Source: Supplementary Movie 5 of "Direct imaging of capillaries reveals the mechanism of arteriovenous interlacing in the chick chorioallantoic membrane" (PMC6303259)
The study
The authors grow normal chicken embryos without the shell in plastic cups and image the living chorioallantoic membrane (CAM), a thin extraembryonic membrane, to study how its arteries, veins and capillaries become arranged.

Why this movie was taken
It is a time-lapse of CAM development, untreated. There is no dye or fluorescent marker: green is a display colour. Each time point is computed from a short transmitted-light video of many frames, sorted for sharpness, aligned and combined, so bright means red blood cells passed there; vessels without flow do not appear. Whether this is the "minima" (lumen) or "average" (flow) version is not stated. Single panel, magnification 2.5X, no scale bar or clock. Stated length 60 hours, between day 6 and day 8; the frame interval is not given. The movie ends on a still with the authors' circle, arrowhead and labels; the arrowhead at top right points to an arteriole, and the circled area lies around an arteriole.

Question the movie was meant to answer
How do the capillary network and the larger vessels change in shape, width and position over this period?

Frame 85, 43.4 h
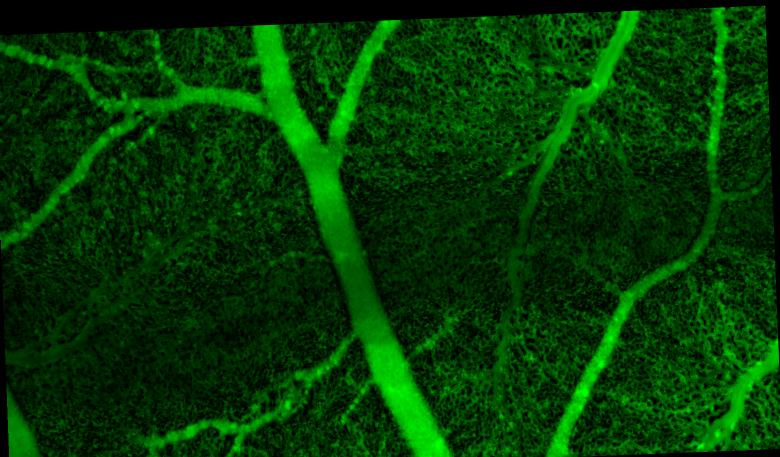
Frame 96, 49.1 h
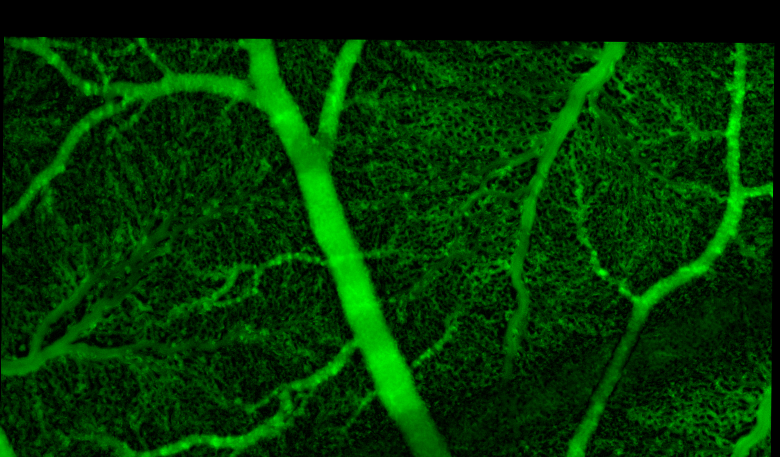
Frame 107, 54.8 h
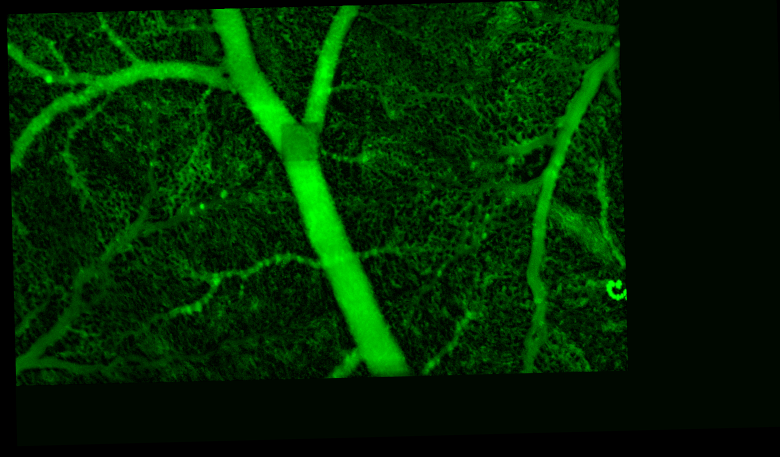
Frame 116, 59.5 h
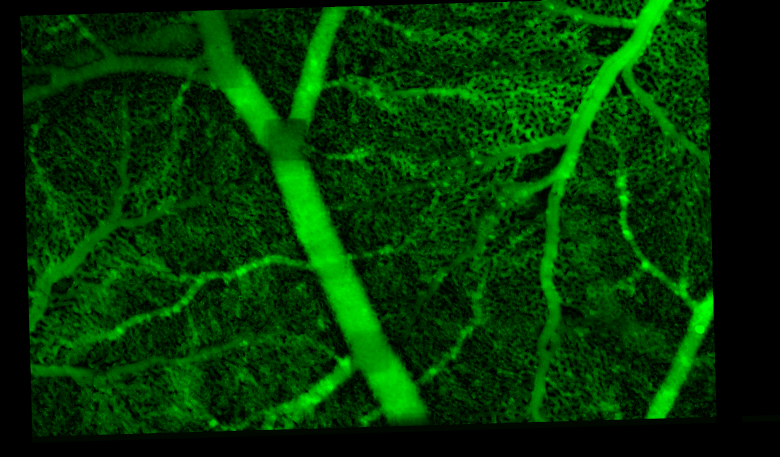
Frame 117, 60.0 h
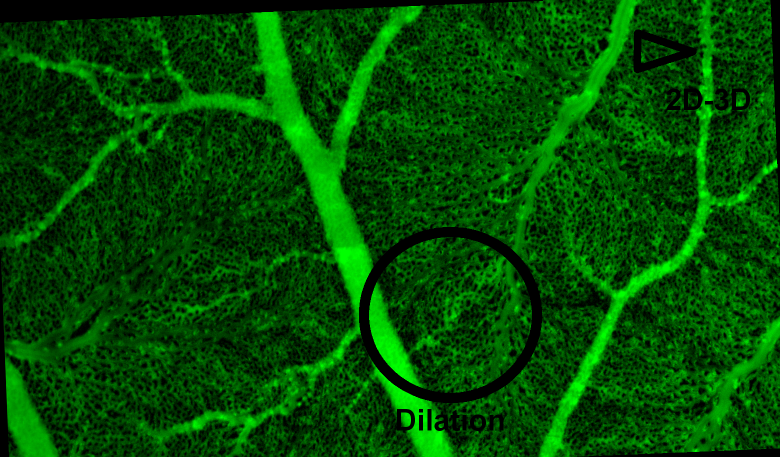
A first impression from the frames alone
The middle beaded twig appears to continue across the central vessel and emerge on the other flank. From about 44.5 h, and most clearly at 46.0, 47.6, 49.1, 52.8, 57.9 and 59.5 h, a thin line runs from the middle twig on one flank, across the wide central vessel, to a short beaded twig on the opposite flank at the same level. The line keeps its anatomical place while the tissue expands, so a seam or other processing edge is unlikely. The notes treat the two twigs as independent branches. Inference: they could be two arms of one vessel that leaves the top of the presumed artery and divides in the capillary plane, as expected if in-plane side branches become a vertical chimney when the artery sinks. Alternatively, a capillary path simply passes over the artery without joining it. This would link the authors' 2D-to-3D idea to a specific paired-branch geometry on a larger vessel.

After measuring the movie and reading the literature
One outlet may feed twigs on both sides
In one chick embryo membrane, a thin line crosses a large blood vessel and joins a small twig on each side, at a place marked by a bright spot for hours beforehand; one upward outlet feeding both twigs would explain this, but depth and flow could not be tested.

The test that would settle this, depth and red-cell direction at the crossing, cannot be run on these projected images. What follows is one crossing in one embryo.

In the chick chorioallantoic membrane, arteries sink below the capillary sheet as they mature. The authors report that side branches in the sheet then swing upright into chimneys, seen from above as bright spots. The first reader noticed a beaded twig that seems to continue across the central vessel to a twig on the other side.

The line is real. In tissue-aligned averages it spans the vessel and meets both twigs, standing above local controls in all three thirds of the vessel in frames 99-110. On the right third it beats its control in 36 of 36 frames from 81, and the right twig does in 30 of 30 from 87. Block-like brightness steps exist in single frames, and the check against image edges is partly circular, but a tilted line joining two twigs is a poor match for a seam.

A bright spot occupies the same place from at least 15 h and outshines the nearby vessel in most frames afterwards. It leads the right-hand line by at least about 11 h and the right twig by about 19-29 h, depending on the measure. I withdraw the tidy order in my first report: a left stub is already visible beside the early spot, and the right-third measure beat its control early, in 8 of 8 frames of 51-58, before falling to 0 of 8 in 67-74.

One chimney feeding two arms would explain the spot and the later right twig. I hold it at about 0.45. The evidence against it is substantial. The second facing pair has a spot but no line, so the rule holds in 1 of 2 pairs. The left twig does not taper, and the right twig is weakest right at its root before it brightens and fades. A capillary path lying over the artery is the main rival: Movie 4 shows such mesh, and PMC8669669 describes mesh re-formed above new vessels.

No other movie confirms it by measurement. Movie 8 has facing twigs, but the ridge was aligned across the trunk in 1 of 11 frames; Movie 4 is suggestive by eye. The paper's Fig. 1a appears to show the layout without comment.

What remains new is narrow: at one crossing, a persistent spot and a line make a shared outlet for two facing twigs plausible. Red cells leaving the spot in both directions would support it; cells crossing without exchange would refute it.

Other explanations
1. A capillary path passes over the artery without joining it (about 0.32). For: capillary mesh is plainly seen over large vessels in Movie 4; Movie 8 frames 3-20 show a wider vessel crossing a trunk as a brighter band; PMC8669669 reports mesh re-established above a new vessel; the middle third already shows excess from frame 51. Against: the persistent spot and the absence of another visible feeder, both indirect.
2. Two separate lateral roots that happen to face each other, with a chimney between (about 0.17). For: the second pair looks like two separate roots; the left root is lateral. Against: a ridge in all three thirds from 75-80 onwards.
3. Processing seam or alignment edge (about 0.03). For: block steps in frames 80 and 87. Against: a tilted line meeting both twigs in aligned averages.
4. A venous segment crossing (about 0.03). Against: the beaded twigs, the authors' mark of arterioles. The right twig does point towards a dim vein-like streak, and its far end was not traced.

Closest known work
PMC6303259 (source, opened in passages) is nearest: same tissue and chimney mechanism. Left as new: only the suggestion, from one crossing, that one outlet serves facing twigs; the layout itself appears in its Fig. 1a.
PMC8669669, Coalescent angiogenesis (opened, passages): in the CAM a new vessel sinks slightly and a mesh is partly re-established above it. Differs: the passages read describe no paired arms from one outlet; it also supports the pass-over rival.
Seven searches returned no other paper on this geometry by title and opening; none of those was opened, and older CAM casting work was not reached.

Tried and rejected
Seam as the cause: unlikely on averages, though the position check is partly circular. Generality: the second pair in this movie gave no line. Movie 8: ridge peaks lay at one level in all three thirds only in frame 126 (2.6 / 3.2 / 3.1 SD at y 229) of 11 frames; other frames were inconsistent, such as 144 (1.8 / 6.0 / 2.8) and 156 (2.2 / 1.5 / 3.6), and 180 was near nothing. That test had no demonstrated positive case, so it neither confirms nor excludes. Movie 4 was judged by eye. Strict order spot, left root, right arm: withdrawn, because an early left stub and early right-third excess conflict with it. Outward fading as evidence of feeding: weakened, because the left twig does not taper. Not testable: depth, join, flow direction.

